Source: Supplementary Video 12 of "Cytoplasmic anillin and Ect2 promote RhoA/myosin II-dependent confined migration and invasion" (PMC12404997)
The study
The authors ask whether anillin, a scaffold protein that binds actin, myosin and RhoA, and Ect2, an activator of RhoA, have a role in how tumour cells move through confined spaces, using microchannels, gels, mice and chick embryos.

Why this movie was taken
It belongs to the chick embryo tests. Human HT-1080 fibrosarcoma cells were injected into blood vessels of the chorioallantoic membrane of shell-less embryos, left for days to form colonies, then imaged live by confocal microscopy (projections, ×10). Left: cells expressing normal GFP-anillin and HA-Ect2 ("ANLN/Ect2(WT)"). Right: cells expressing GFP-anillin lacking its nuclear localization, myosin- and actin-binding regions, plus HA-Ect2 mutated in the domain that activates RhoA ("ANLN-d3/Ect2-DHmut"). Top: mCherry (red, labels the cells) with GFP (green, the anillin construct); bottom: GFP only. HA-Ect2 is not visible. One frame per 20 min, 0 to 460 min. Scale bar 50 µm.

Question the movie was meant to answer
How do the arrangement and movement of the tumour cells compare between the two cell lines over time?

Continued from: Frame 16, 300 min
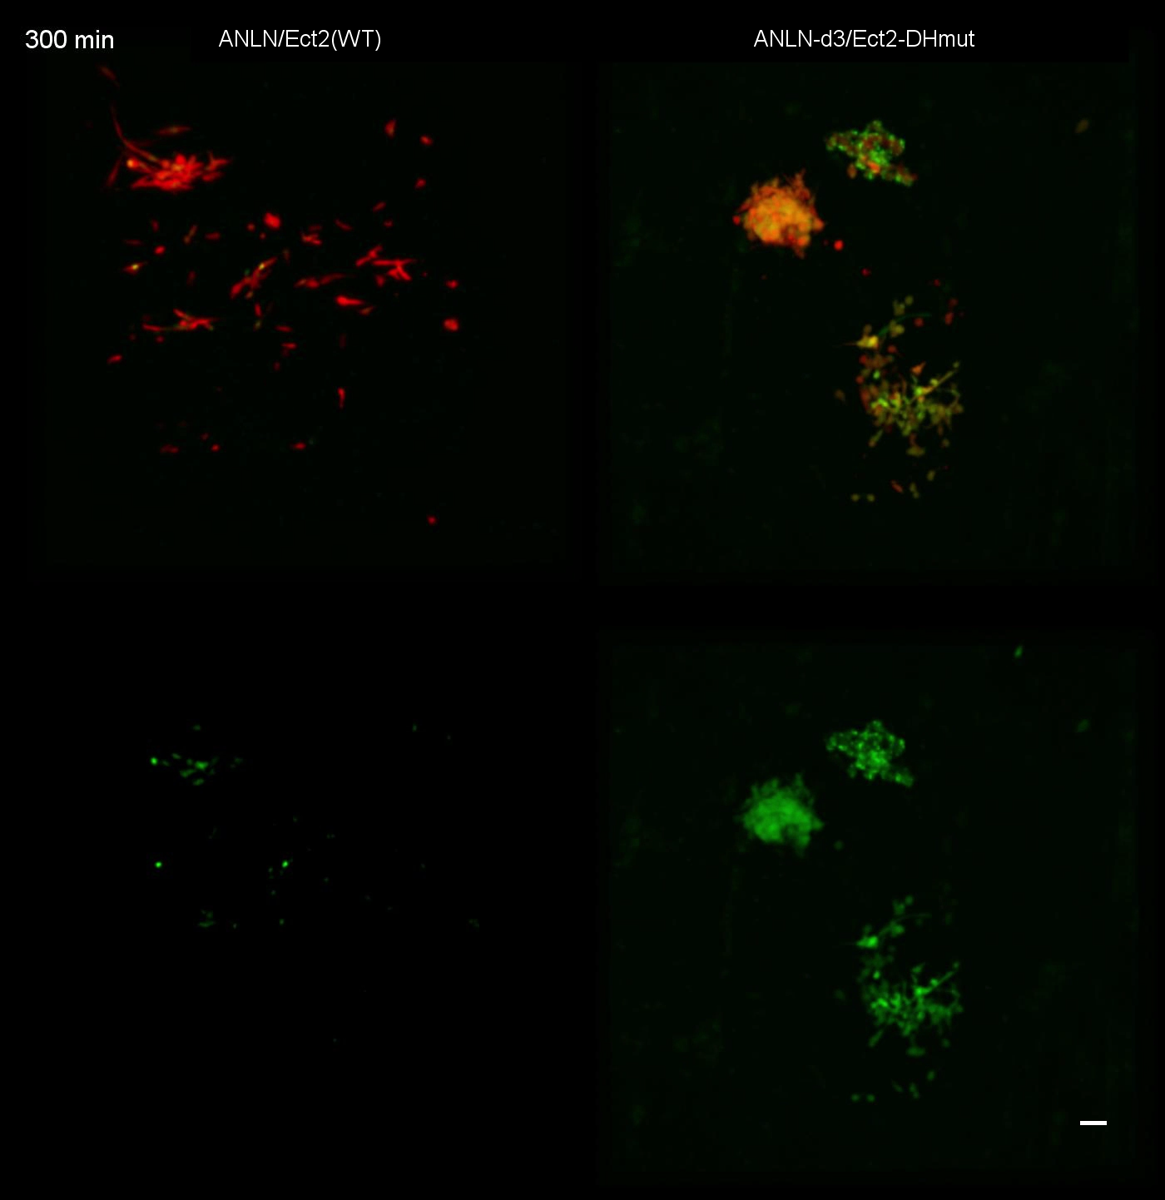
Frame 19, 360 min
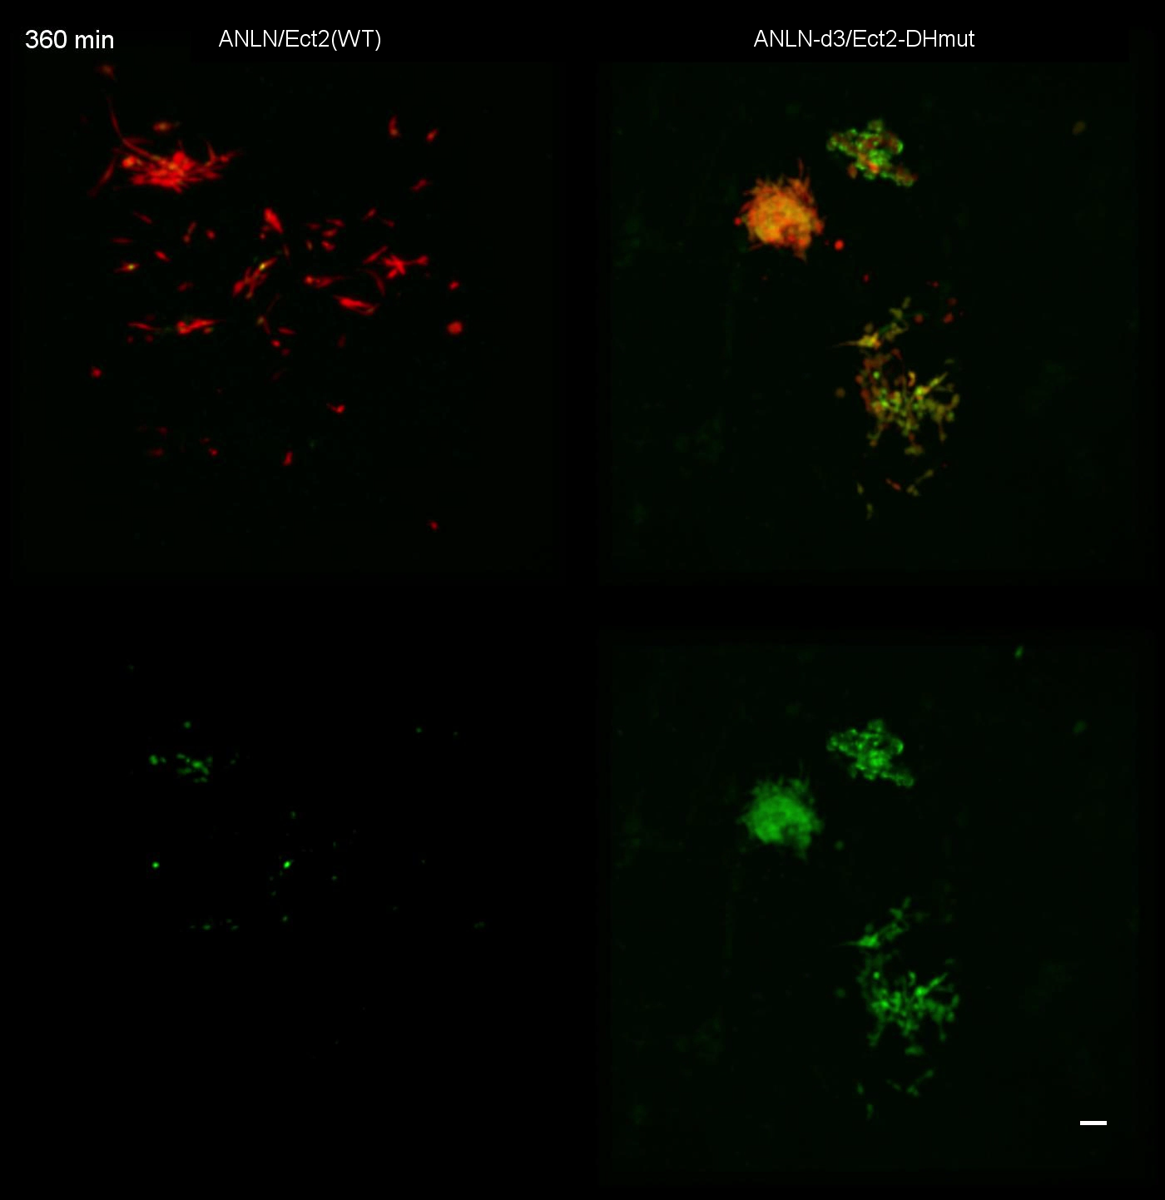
The wild-type cells continue to alternate elongation and retraction, which does not always produce travel. A rounded cell in the central area sends out a tail tens of micrometres long, then draws most of it back while its body hardly moves, perhaps probing the matrix without a firm hold. By contrast, the cell that left the long strand goes about 40 µm further, then stalls and rounds. The two isolated travellers stop diverging and head roughly the same way, about 25–30 µm against neighbours shifting under 10 µm. The dense bundle extends another process outward around its anchored core.

The mutant cells re-elongate: rounded bodies in the branched cluster's upper arm become angular and sprout fine processes, and the bright cell at its base lengthens its spike to tens of micrometres without its body following. Below the cluster, two rounded cells stretch and separate, each shifting roughly 20 µm in opposite directions. Mutant translocation is therefore reduced rather than absent; all three clusters still hold position.

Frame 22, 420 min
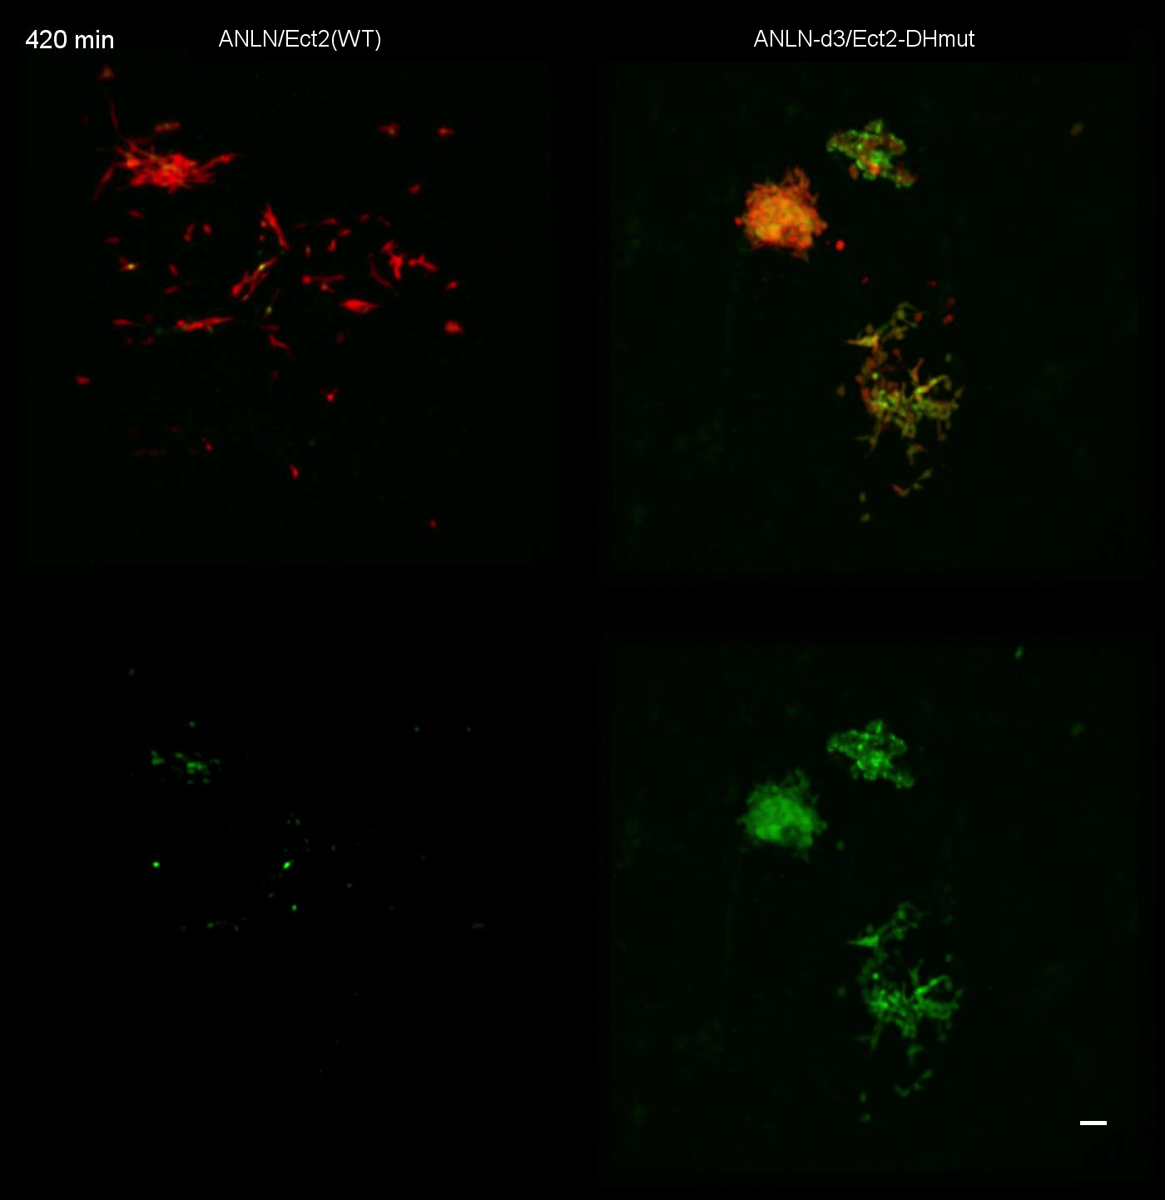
The wild-type cells are still moving the whole cell, nucleus included, along their protrusions. In the central chain, a thin process already lies ahead of one cell, and that cell's compact GFP-anillin spot, presumably the nucleus, advances along it by about 25 µm while a bright neighbouring spot stays put. This fits protrusion first, then forces that bring the bulky nucleus forward. The nearby large spindle stretches back towards this chain. The cell that left the long strand elongates again and gains another 25–30 µm outward, so its stall was a pause. The two isolated travellers part again, each by about 27 µm, so their brief alignment was probably coincidental.

The mutant clusters hold position while their edges remodel: the long spike at the base of the branched cluster's upper arm partly withdraws, and the arm's cells now form an open web of thin processes instead of a row of rounded bodies. Below, two outlying cells shift roughly 15 µm away from the cluster. Mutant motility is therefore weaker and less frequent, not abolished; residual RhoA activation by other factors could support it.

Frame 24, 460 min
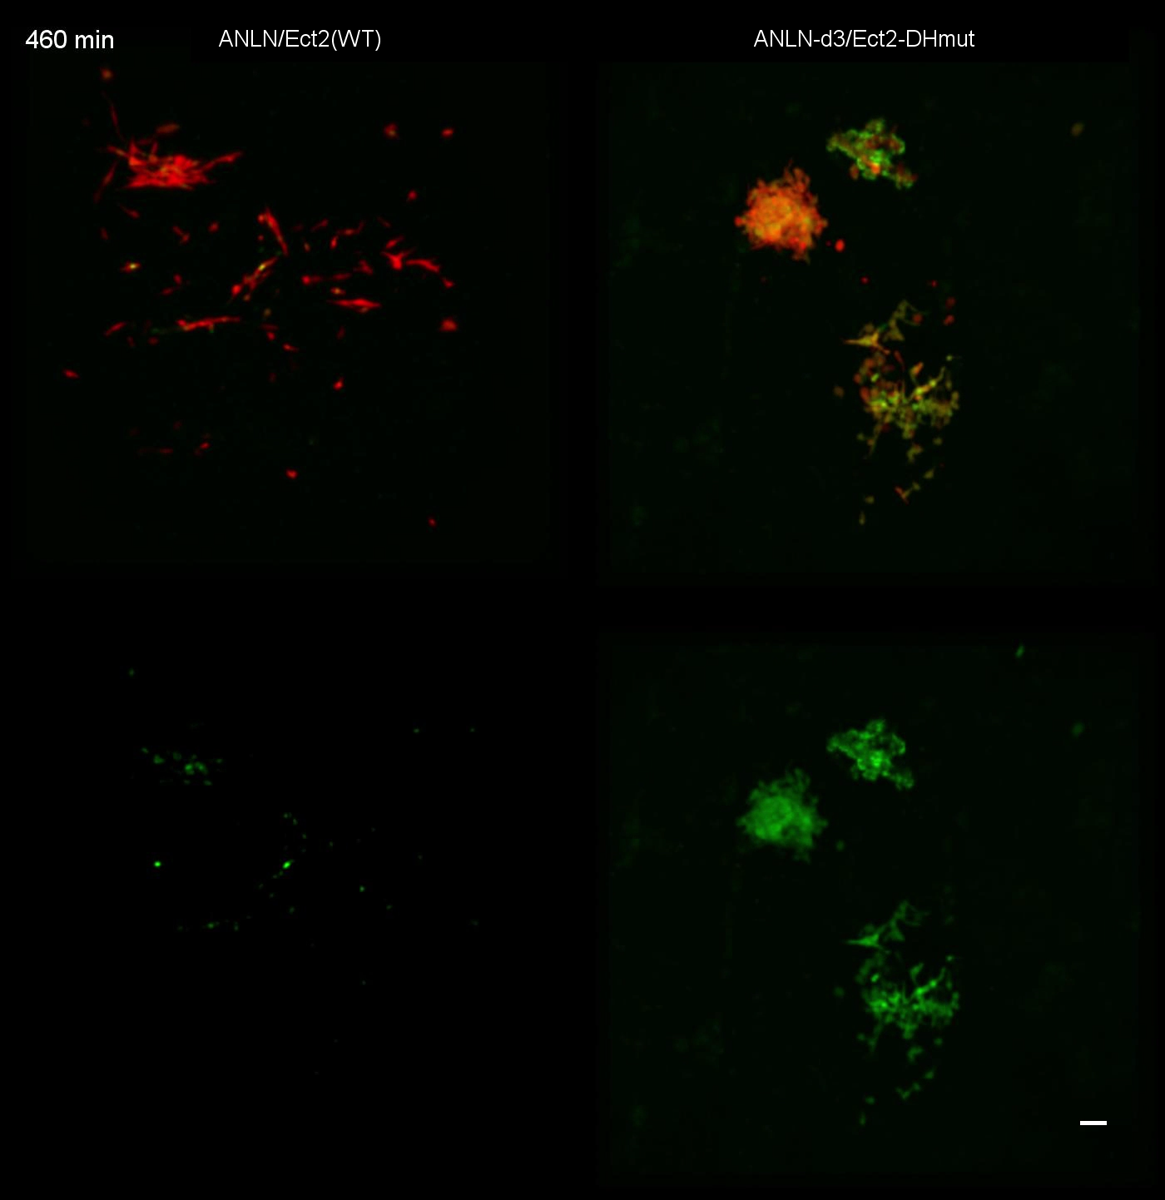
The wild-type cells keep coupling elongation to body movement. One isolated traveller stretches into a spindle, then shortens into a compact body about 25 µm from its start, while neighbours shift far less. This fits protrusion, attachment and contractile recovery. The cell that left the long strand gains about another 25 µm outward. The large central spindle lengthens, and a slender cell nearby shortens towards one end, so these phases remain unsynchronised. The dense bundle's core stays anchored. The GFP-anillin spot that advanced below the central chain falls back to its earlier brightness after a brief peak at 420 min, so altered depth is likelier than protein loss.

The mutant clusters keep their positions as a rim branch extends and some outliers separate or shift modestly. The compact cluster's mCherry footprint is now about a quarter larger than at the start, gained at its spiky rim; spreading and growth could both contribute. Over 460 min, separately trackable wild-type bodies shift a median of about 10 µm per hour and exceed 20 µm in a quarter of hours, against about 4 µm and 3% for mutant bodies. This supports a role for anillin–Ect2 signalling in converting shape change into translocation. However, both proteins are altered together and only one field per line is shown, so neither their separate contributions nor local tissue effects can be resolved.

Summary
Tumour cells move through tissue by extending a protrusion, gripping, then pulling up nucleus and rear. In other cells in 3D matrix, Ect2 activates RhoA at the rear to drive that retraction (PMC6863396). At 0 min, wild-type cells are already scattered as spindles, rounded cells and strands around one dense bundle, while mutant cells sit in three clusters.

Wild-type cells lengthen and shorten out of phase. By 180 min some retract their rears and the long strand has broken. Two isolated cells move up to 20–45 µm per hour and repeatedly change heading. A cell leaving the strand at about 200 min lies nearly 200 µm from its start by 460 min, with a pause near 360 min. At 420 min a GFP-anillin spot, presumably a nucleus, has advanced along an existing process. The dense bundle's core stays anchored, although a cell detaches from its arm by 60 min and another is drawn back into it by 120 min.

Mutant cells also extend and withdraw processes. The branched cluster's upper arm changes from a row of rounded bodies into a web of thin processes by 420 min, and the compact cluster's rim spreads, enlarging its footprint by about a quarter. The clusters stay in place; from about 360 min a few outliers shift some 15–20 µm per hour.

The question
Wild-type cells are dispersed and many travel individually, with changing directions and loose contacts. Mutant cells stay clustered and mostly reshape on the spot, so their translocation is reduced but not abolished. Among bodies that can be followed separately, median displacement is about 10 µm per hour for wild type and 4 µm for mutant. The 0 min frame shows the difference in arrangement. Comparing 0, 240, 360 and 460 min shows the difference in movement: wild-type single cells and strands rearrange, whereas the three mutant clusters remain recognisable in the same places.

The movie answers the descriptive question clearly for these two fields. It answers the cause only partly: both proteins are altered together, the starting arrangements differ, contraction is not measured, and local vessels and matrix are unseen.

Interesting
1. Mutant cells keep protruding and retracting without much travel; the compact cluster is spikier at 360 and 460 min than at 0 min, and one cell grows a spike tens of micrometres long while its body stays put. Nuclear pulling may fail, or adhesion may be wrong: losing anillin strengthens attachment to collagen in breast cancer cells (PMC6947866). I am confident of the shape changes, less so of the mechanism. Traction measurements with myosin and adhesion reporters would test it.

2. Small mCherry-bright cells with little detectable GFP, beside the compact mutant cluster, hardly move in 460 min. If they express little mutant anillin, local confinement or poor health may also immobilise cells. My confidence is low, since HA-Ect2 is invisible. Mixing wild-type and mutant cells in one tissue, with vessel and viability labels, would separate these.

3. Several moving wild-type cells show little visible GFP-anillin, and elsewhere it stays in compact spots. A small cortical pool, or endogenous anillin, might suffice for movement; at higher magnification, another movie of this study shows GFP-anillin faintly lining the front and rear of a confined cell beside its very bright nucleus. Moderately sure of the pattern, since depth and display matter; high-resolution imaging with a nuclear marker, and anillin depletion, would test it.

